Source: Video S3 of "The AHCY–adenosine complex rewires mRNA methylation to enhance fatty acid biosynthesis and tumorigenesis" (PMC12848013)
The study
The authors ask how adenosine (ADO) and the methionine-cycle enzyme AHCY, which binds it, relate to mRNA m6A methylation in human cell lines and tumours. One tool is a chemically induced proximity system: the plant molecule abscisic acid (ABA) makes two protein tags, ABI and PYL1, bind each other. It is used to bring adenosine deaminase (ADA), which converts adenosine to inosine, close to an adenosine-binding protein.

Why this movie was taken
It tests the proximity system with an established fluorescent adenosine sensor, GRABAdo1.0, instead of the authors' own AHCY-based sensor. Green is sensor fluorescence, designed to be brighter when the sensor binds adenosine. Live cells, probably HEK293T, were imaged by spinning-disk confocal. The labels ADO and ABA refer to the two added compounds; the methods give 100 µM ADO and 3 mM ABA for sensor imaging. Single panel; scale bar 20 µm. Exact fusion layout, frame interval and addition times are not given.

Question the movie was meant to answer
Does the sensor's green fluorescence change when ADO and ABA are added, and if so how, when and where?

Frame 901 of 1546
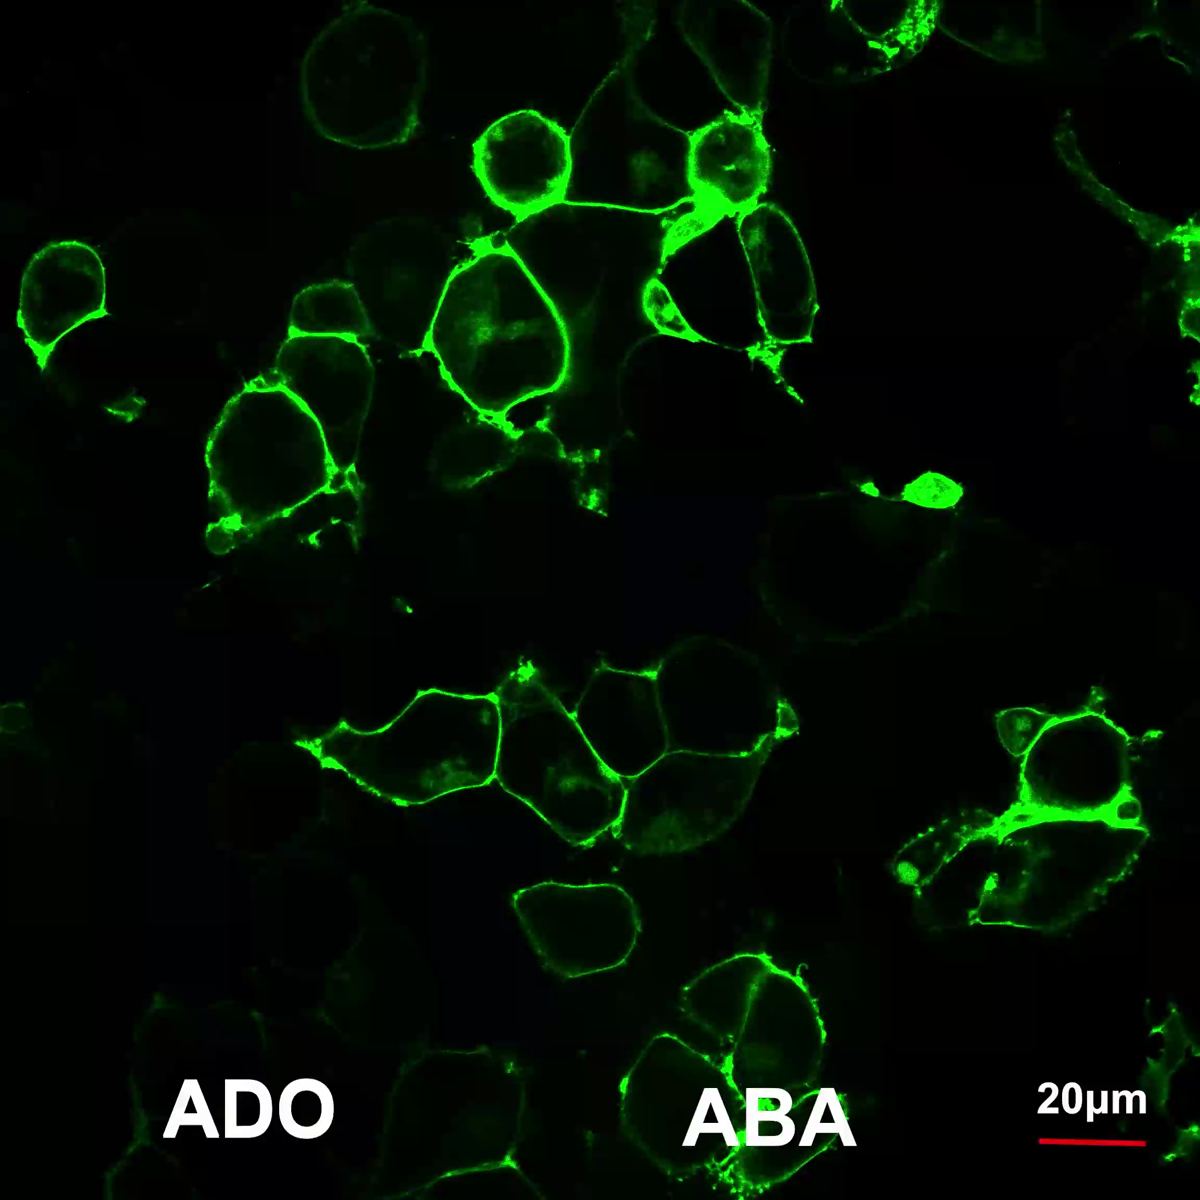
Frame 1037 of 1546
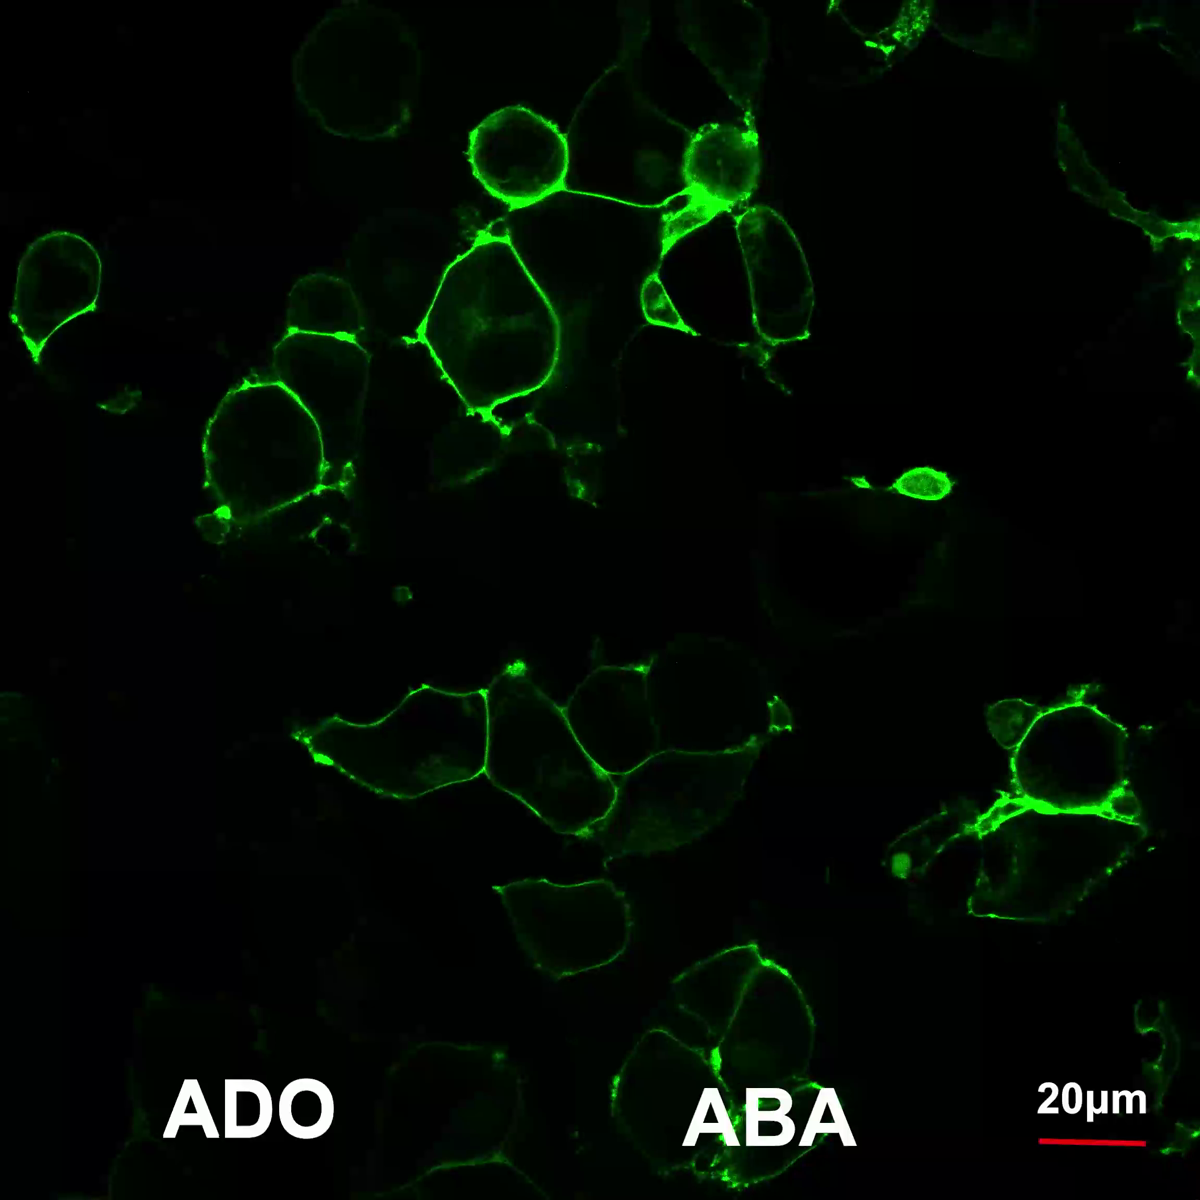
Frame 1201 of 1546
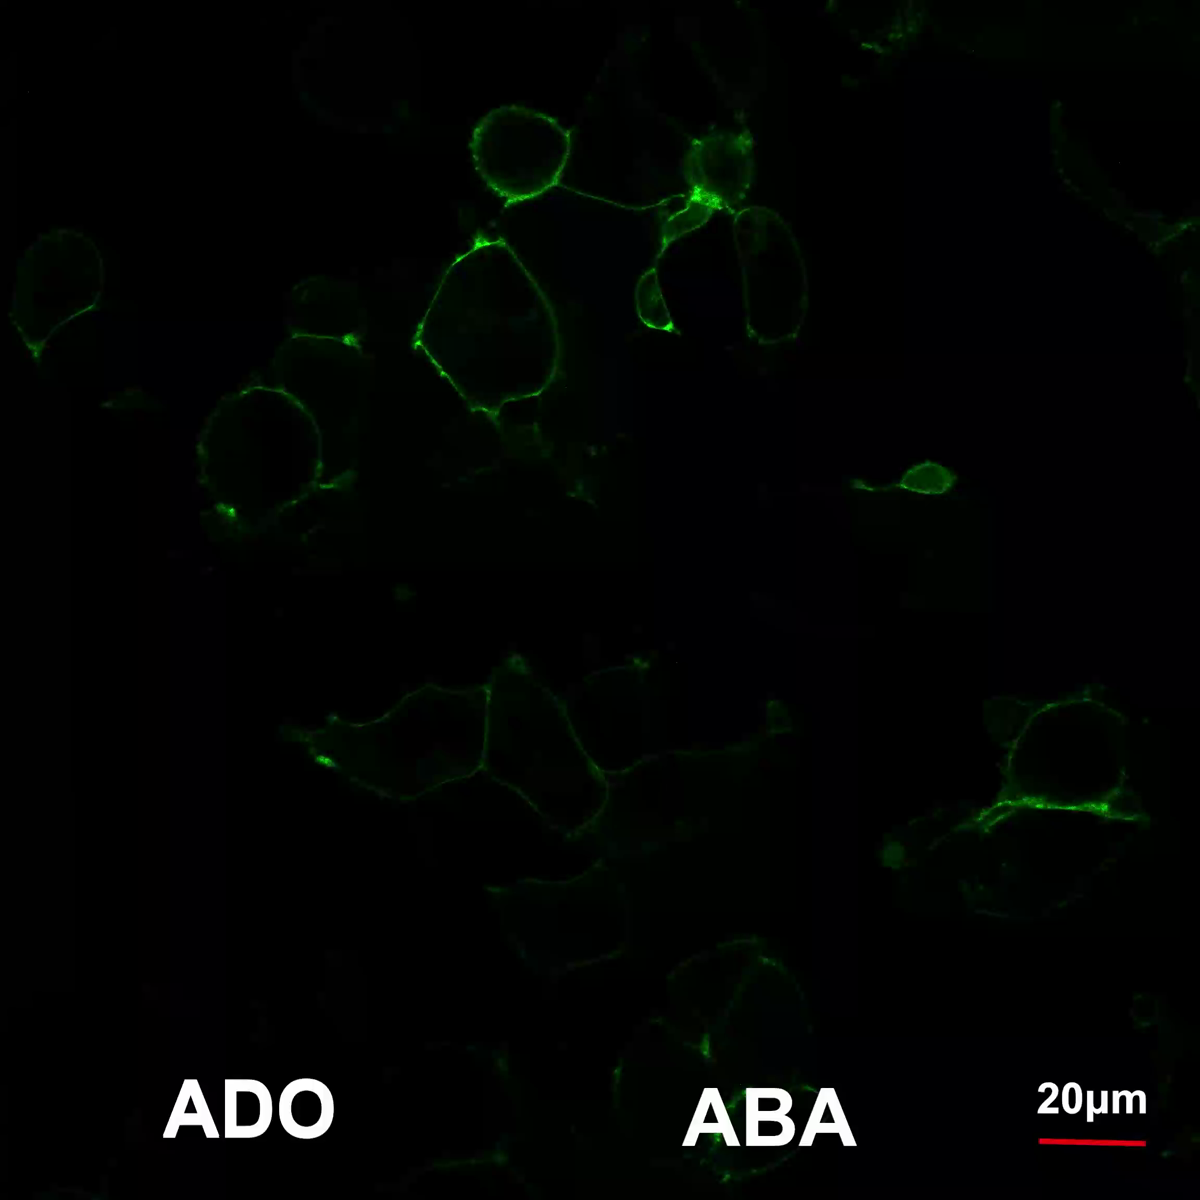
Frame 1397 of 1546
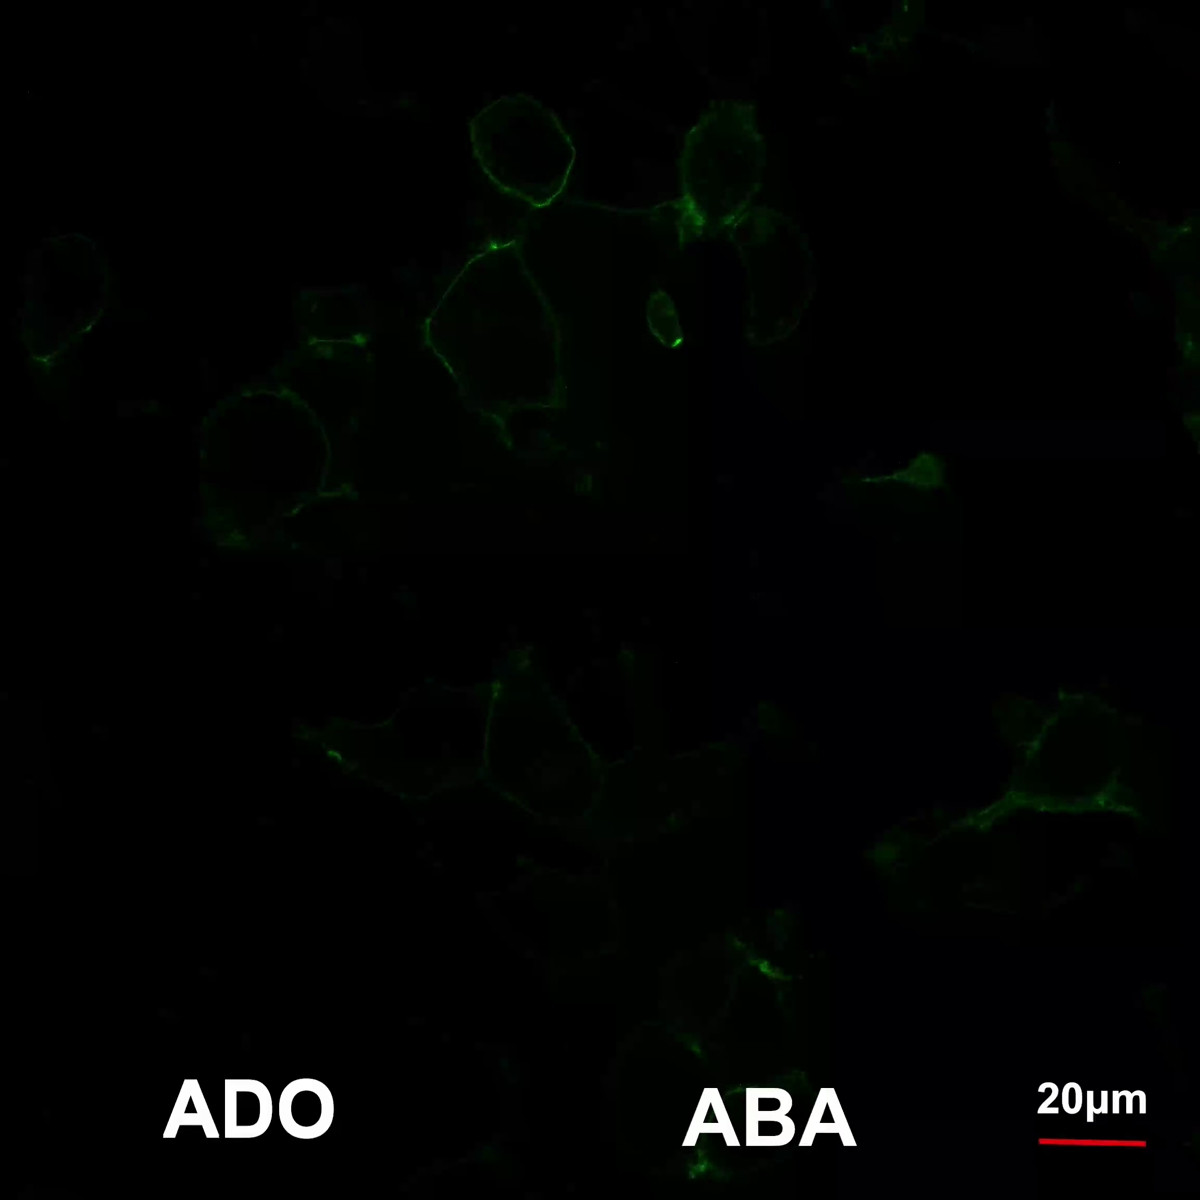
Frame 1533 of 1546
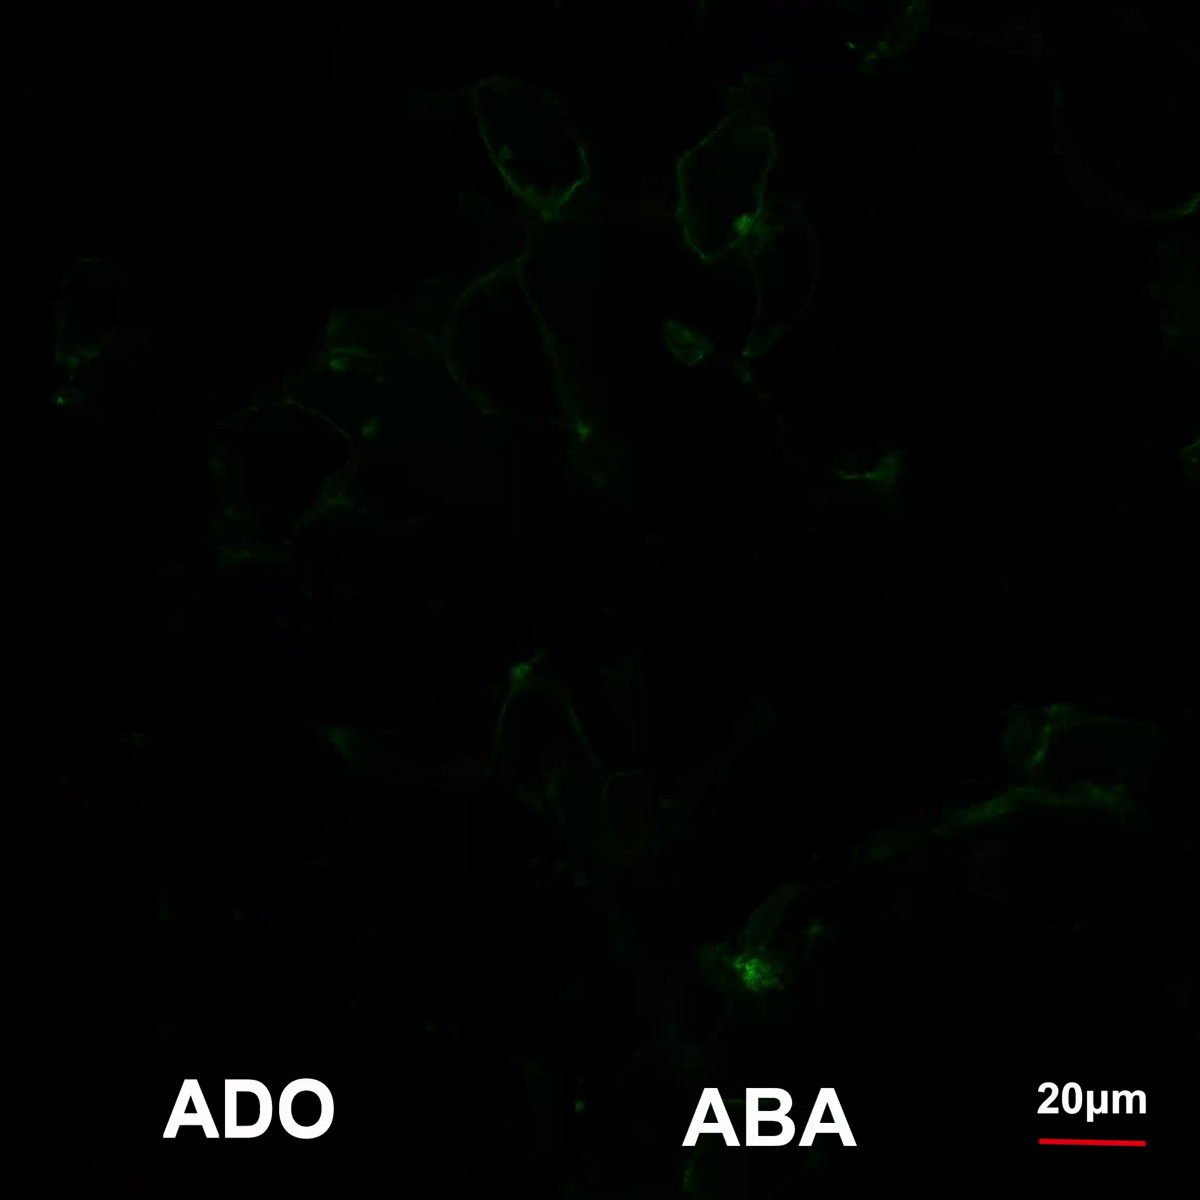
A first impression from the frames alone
Sensor falls well below its pre-ADO level, in what looks like nearly the starting optical section. Seen: rims pass their pre-ADO brightness around frame 1160 and end at roughly a fifth of it (display scaling unknown). Several profiles also regain their starting form at the end: the large polygonal cell recovers its long straight far wall and lower corner, a small isolated oval reappears where the crescent had been, the compact stalked profile flattens again, and a ragged fringe tops the lowest cluster, as at frame 1. Inference: the section has probably returned close to where it began, so focus loss alone is a weaker explanation for the deficit. Knowledge: removing added adenosine can return a reversible sensor only to rest. Either the resting rims were largely occupied by cell-released adenosine, or the sensor itself became dimmer (bleaching, acidification by 3 mM ABA, surface loss). The first option would mean recruited ADA lowers endogenous adenosine too, which would be new and useful; the second would undermine the readout.

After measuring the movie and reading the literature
Adenosine sensor ends dimmer than it started
In all ten cell areas measured in one movie, the green adenosine sensor fades after abscisic acid to below its brightness before any adenosine was added; the paper already plots such a fall, and its cause was not tested, though dimming of the sensor seems likelier than removal of the cells' own adenosine.

The tests needed to assign a cause were not available: no non-binding sensor, dead enzyme, pH-matched ABA or equally long untreated recording. What follows separates what is seen from what is inferred.

Seen. The movie asks whether bringing adenosine deaminase to an adenosine sensor undoes its response. The sensor goes further than undone. In ten correctly placed boxes, the bright-rim signal is above its pre-adenosine level just before ABA in 10 of 10 and below it in 10 of 10 by frame 1207. At frames 1252-1357 nine boxes stand at 11-24% and the tenth, a dim oval, at 39%. The box mean is less clean: the oval is 0.98 at the end.

The claim that the field returns to nearly its starting optical section is not supported. The match to the start is better at the end than before ABA in only 2 of 10 boxes, and the median falls from 0.51 to 0.24. A dimmed copy of the starting frame still matches at 0.81, so dimness alone is not why. The polygonal cell does regain its straight wall. Start and end are therefore not matched sections, which weakens any exact ratio. Yet from just before ABA to frame 1252 the section stays fairly similar (0.68) while all ten boxes collapse, so focus alone is unlikely.

The other ABA movie repeats the deficit in both cells. The adenosine-only movie does not fall late, but it is minutes long and drifts before adenosine.

Source. Fig. S3c plots a plateau near -0.65, and Fig. 3d near -0.55 for the AHCY sensor. The text read mentions only a decrease. The finding is thus in the paper, unexplained.

Inferred. Removing added adenosine should only restore rest. Further loss needs either resting occupancy by cell-released adenosine or a dimmer sensor. I favour a dimmer sensor, about 65%. ADA-PYL1 as printed has no signal peptide, while GRABAdo reads extracellular adenosine; bath ADA returns HEK293 responses to basal within minutes; and ABI/PYL acts within minutes, against about 45 min here. Against this, the signal plateaus, and the loss accelerates from about 1% to 20% per acquisition before stopping, so steady bleaching is not enough. There was already a 14% fall before any addition. Acidification is chemically plausible, but no immediate drop is seen.

Nearest known result: the source's own Fig. S3c. What remains is a caution about the readout, for this movie's ten boxes and one companion movie.

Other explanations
Probabilities overlap except where stated as main cause.
1. Recruited ADA lowers resting, cell-released adenosine: about 10% as main cause. For: a plateau and a delayed steep fall fit; GRAB eCB2.0 can go below baseline with an inverse agonist (PMC11084632). Against: topology above; 100 uM ADO in the bath; overall ADO reported unchanged by ABA (HCT116, 24 h, intracellular); Sensor C1 shares it.
2. Focus or section change alone: about 10%. For: the section changes throughout; match to start is already only 0.51 before ABA and 0.44-0.47 when the boxes cross F0, so F0 and later values never come from matched sections. This is a serious limit on depth. Against: from 847 to 1252 the section stays fairly similar (0.68) while signal falls about tenfold, and all ten boxes fall.
3. Acidification by 3 mM ABA: about 25% as contributor. For: un-neutralised acid in 10 mM HEPES would give about pH 6.6 (my calculation). Against: no immediate drop (16.0, 16.9, about 16 around 841-871); whether it was neutralised is unstated.
4. Photobleaching alone: about 10%. For: signal fell 14% over the first 91 frames, before any addition. Against: 0.8 to 20% per acquisition, then none. Acquisition intervals are unknown.
5. Display or exposure change: about 5-10%. Abrupt steps occur at about 712-727 (up) and 1168-1171 (down) and are unexplained; most of the fall is progressive.

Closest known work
Nearest: PMC12848013 (source, opened): Fig. S3c plots the same below-baseline fall; left as new here is only the per-region count, the section check and the caution.
PMC5770336 (opened): HEK293, bath ADA brings an adenosine cAMP signal to basal in minutes, no fall below basal described in passages read; different readout and enzyme location.
PMC11084632 (opened): GRAB eCB2.0 below baseline with rimonabant in HEK293, read as inverse agonism; different receptor and cause.
PMC10987586 (opened): GRABAdo reports extracellular adenosine; zebrafish liver.
PMC11672293 (opened): GRABAdo1.0 with its non-binding mutant, the control missing here.
PMC8709788 (opened): ABA/ABI-PYL acts in minutes; no adenosine.
The original GRABAdo paper was not found, so its resting occupancy and pH data were not checked.

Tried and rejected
Near-return of the section: rejected, 2 of 10 boxes, also by whole-field match. Focus alone: disfavoured, not excluded. Constant-rate bleaching: rejected by changing decay rate. Immediate acid drop: not seen. Own errors: boxes in checks were displaced downwards and are superseded by a check, which gave the same conclusions; some crops in a check were off target; a missing frame name failed a check, rerun as a check. Search on the sensor name returned nothing relevant.

